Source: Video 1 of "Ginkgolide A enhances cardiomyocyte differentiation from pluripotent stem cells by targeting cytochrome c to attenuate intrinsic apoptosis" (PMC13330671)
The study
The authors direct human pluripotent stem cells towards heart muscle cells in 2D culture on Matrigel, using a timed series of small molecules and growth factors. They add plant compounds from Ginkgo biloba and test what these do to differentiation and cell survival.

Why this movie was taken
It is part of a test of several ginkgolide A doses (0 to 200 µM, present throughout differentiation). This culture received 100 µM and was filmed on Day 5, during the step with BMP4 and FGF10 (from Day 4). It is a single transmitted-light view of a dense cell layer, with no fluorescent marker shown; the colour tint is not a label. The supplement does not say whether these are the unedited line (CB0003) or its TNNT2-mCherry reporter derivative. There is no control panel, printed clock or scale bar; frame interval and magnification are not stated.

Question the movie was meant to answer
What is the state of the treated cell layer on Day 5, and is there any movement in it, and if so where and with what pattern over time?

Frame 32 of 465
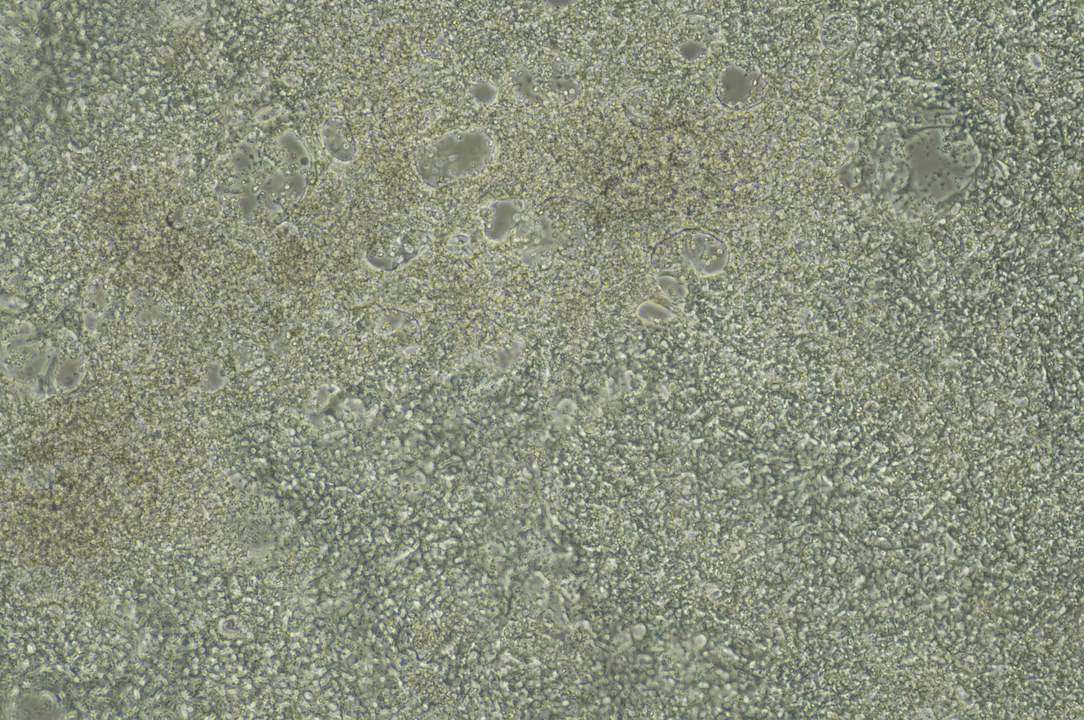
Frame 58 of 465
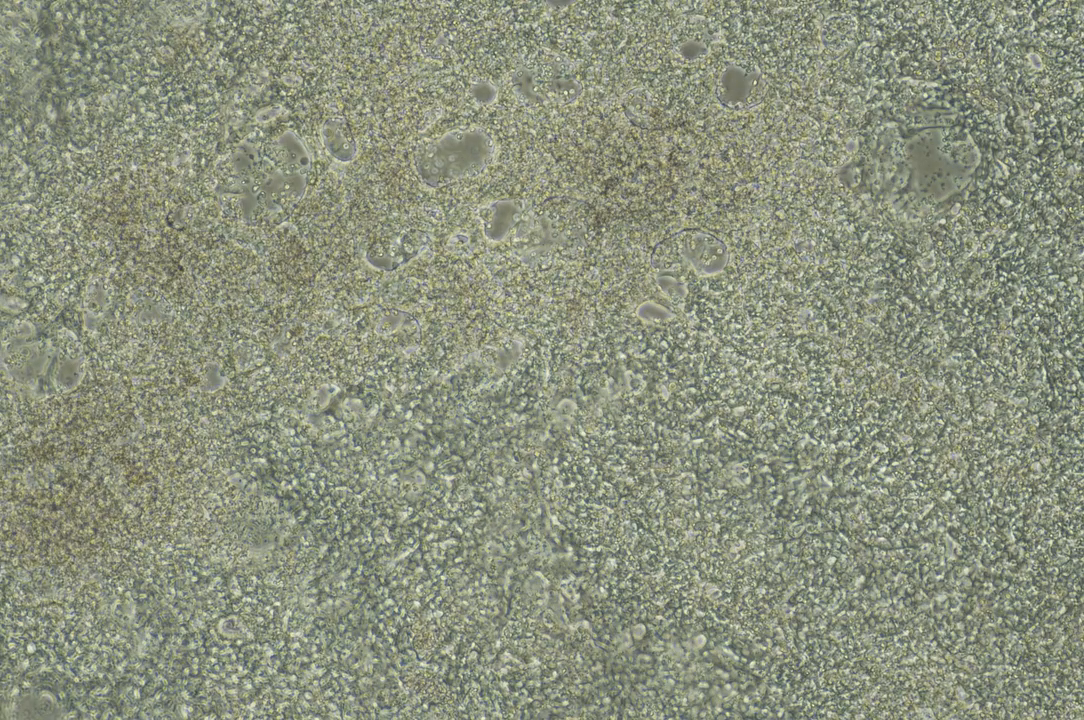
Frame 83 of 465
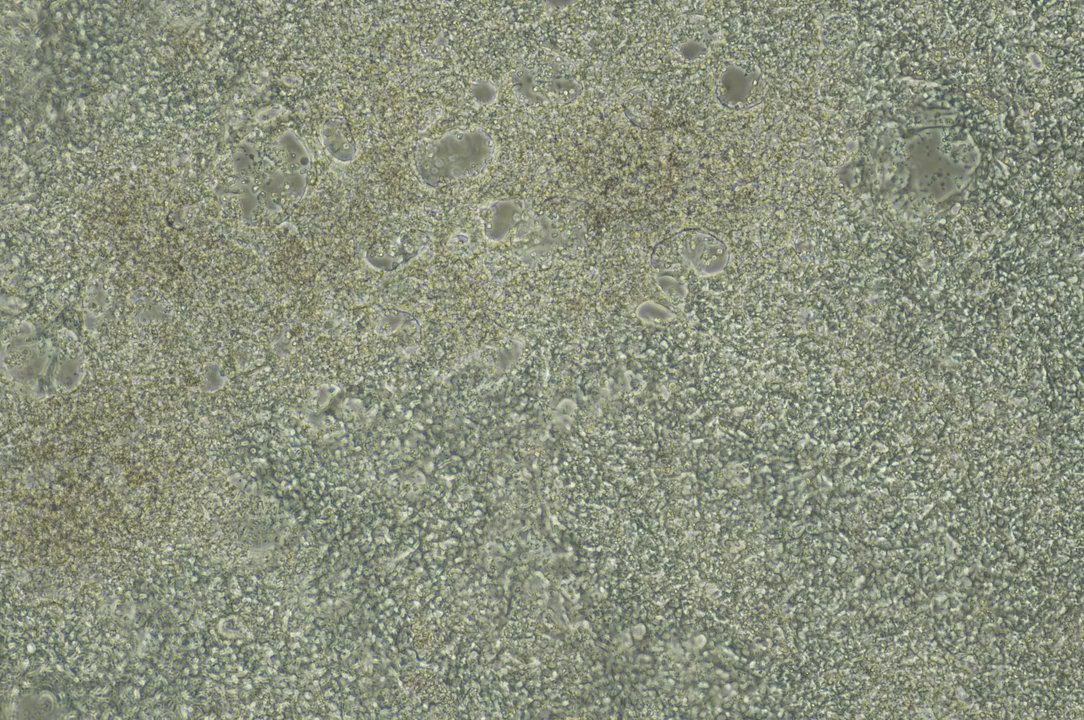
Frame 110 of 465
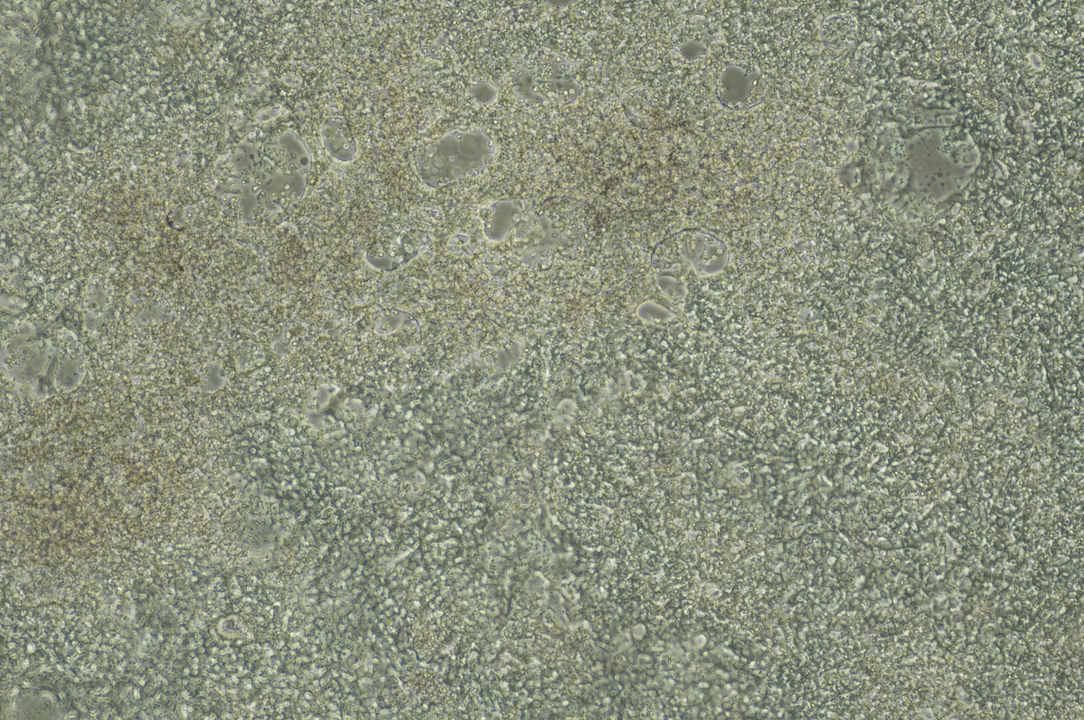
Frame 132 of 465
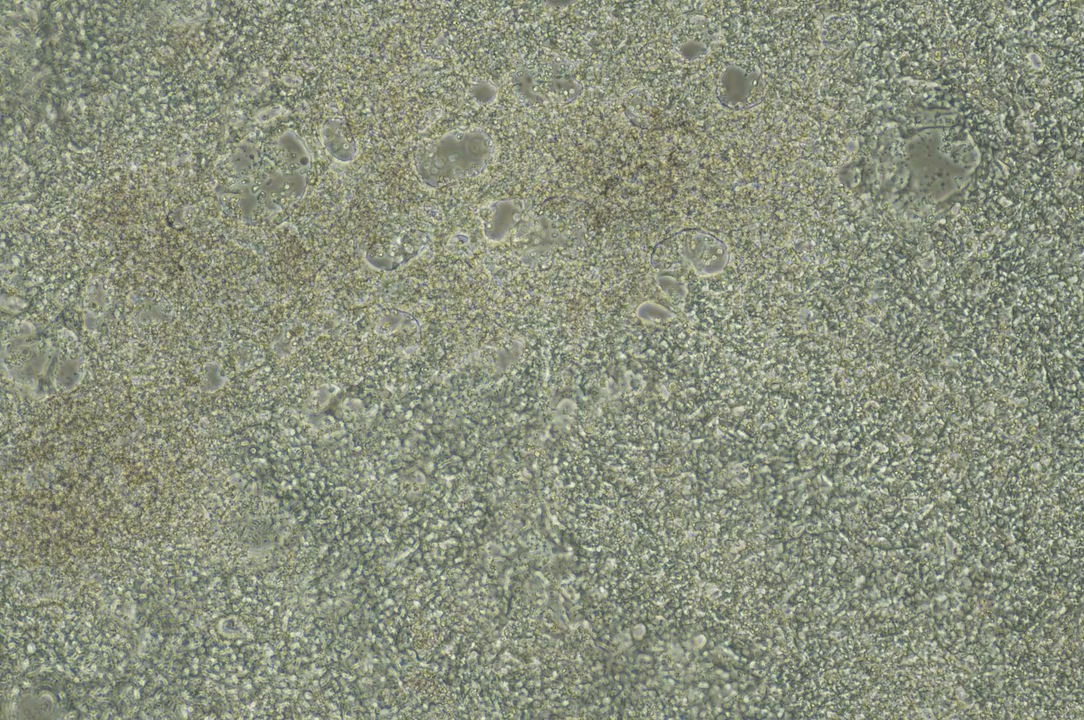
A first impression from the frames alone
Sustained regular contraction already on Day 5, one day into BMP4 and FGF10. The notes record 15 complete inward and outward cycles with no decline. Human cardiac monolayers made with other Wnt-based protocols have been reported to start beating around day 8 to 9 (PMC8987729), so this culture looks early. Faster sarcomere assembly, better survival of early cardiac cells or earlier calcium cycling under ginkgolide A are guesses. The base protocol alone may be this fast, and the movie has no untreated control.

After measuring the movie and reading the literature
Stem-cell sheet already beating on day five
In both available films (2 of 2, each treated with ginkgolide A), a sheet of human stem cells turning into heart muscle beats regularly on Day 5; the source paper already says so, and with no filmed untreated culture the films cannot show that the drug caused the early start.

What cannot be tested comes first: no untreated culture was filmed, so these movies cannot show that ginkgolide A brought beating forward.

What is seen is regular beating on Day 5 in 2 of 2 treated fields. In the 100 µM movie the sheet looks still in single frames, but tracking gives two leading oscillations with 15 peaks each, about 30 frames apart. Amplitude averages 2.94, 2.95 and 2.97 over successive thirds, so the first reader's 15 cycles without decline hold. The motion is tiny: the strongest spot strains about 0.4%, and the oscillations hold only about a fifth of all measured motion. It comes from scattered foci rather than the whole layer. All 14 strongest foci share one frequency, though only 7 show all 15 contractions individually. Neighbouring patches strain in opposite directions, and an off-beat frequency gives almost nothing; shake, focus and compression therefore fail as explanations. The 150 µM movie repeats it more strongly, with 16-17 cycles.

In both fields the selected foci (14 and 9 of 25 candidates) show ordered lags, earlier at the right. Coupling is my inference. The selection caps the lags, one focus is unstable, and mechanical delay is not excluded. The nearest comparison is the mouse cardiac crescent, where first foci generally beat at one rate (PMC5059139).

Is Day 5 early? Day 8-9 is correctly quoted (PMC8987729), but faster human monolayers begin at Day 6 (PMC4338295; PMC5770158), as do heart organoids (PMC8390749). The lead over these is about one day, and this protocol contains CHIR and Activin A, the pair that gave Day 6 in PMC4338295.

Is it the drug? The authors say so: Day 5 beating at 100 and 150 µM only, and the supplement titles this movie accordingly. NKX2-5-positive cells on Day 5 rise from 26% to 90% at 100 µM. Against this, ISL1 and GATA4 are not significantly raised at 100 µM, and at 150 µM progenitors show lower TBX5 and negative scores for motor-protein and muscle-cytoskeleton terms. Survival alone is unlikely: 200 µM had least apoptosis yet lost MESP1, ISL1 and GATA4. No viewed figure plots onset, and the cited Fig. S1C is by its legend a Day 8 still that I could not open.

Verdict: the beating is real and is the paper's own stated result. The cause is plausible, about even odds, and untested here. Filming untreated sister wells from Day 3 to Day 9 at a known frame rate would decide it.

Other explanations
(1) Base protocol already fast, about 40% that untreated wells start within a day. For: CHIR plus 5 ng/ml Activin A; CHIR plus low Activin A moved beating from Day 8 to Day 6 in PMC4338295; TNNT2 mRNA already up at Day 4 without GA. Against: authors report stable beating by Day 8 in the base protocol and Day 5 beating as unique to GA, though 'by Day 8' is not a measured onset; early BMP4 inhibited cardiogenesis in PMC4338295 and retinoic acid delayed beating in PMC5770158, and both are in this base medium.
(2) Better survival alone, about 10%. For: Day 5 apoptosis 34% to 17% at 100 µM. Against: 200 µM had least apoptosis (8.5%) yet reduced MESP1, ISL1 and GATA4, and beating is reported only at 100 and 150 µM. The text assigns 8.5% to 150 µM; Fig. 5A labels that plot GA200 and gives 14.5% for GA150.
(3) Vibration, focus oscillation or compression, <3%. For: sub-pixel motion in a compressed file. Against: neighbouring patches in opposite phase, off-frequency null, harmonics at 150 µM.
(4) Non-cardiac rhythmic contractility, <3%: no clock and no marker in the movie exclude it; context and the paper's NKX2-5 data speak against it.

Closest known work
Nearest: PMC13330671 (source, opened), same finding, stated outright; nothing about Day 5 beating is left as new. Next: PMC4338295 (opened), human ESC monolayer, CHIR plus low Activin A, beating by Day 6 rather than Day 8; same kind of acceleration, different agent, one day later. PMC5770158 (opened), human ESC monolayer, Day 6 usual start; retinoic acid or ISL1 loss delays it. PMC8390749 (opened), human heart organoids beating as early as Day 6; 3D. PMC8987729 (opened), Day 8-9 in two Wnt monolayer protocols; the benchmark is quoted correctly but is not the fastest. PMC5059139 (opened), mouse crescent first beats in foci generally at one rate, with calcium transients crossing non-contractile tissue; nearest to the shared-rhythm foci here. PMC10163040 and PMC10716495 (opened): no onset day in passages read. What is left over: only the unmodelled lag between foci, not analysed in the source.

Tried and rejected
Whole-frame difference and mean intensity: dominated by compression steps and background change; no beat seen. Kymographs through the strongest main-movie focus: no convincing beat by eye. PC3 in the main movie: slow irregular motion, not the beat. Slower pacemakers at the 7 weak foci: rejected because their spectral frequency is the same. Strength or rate difference between 100 and 150 µM as a dose effect: rejected, one field each, unknown frame rate and magnification. Not run: lag analysis without spatial smoothing or without the same-half-cycle rule. Cannot be run: untreated control, calcium or marker test.

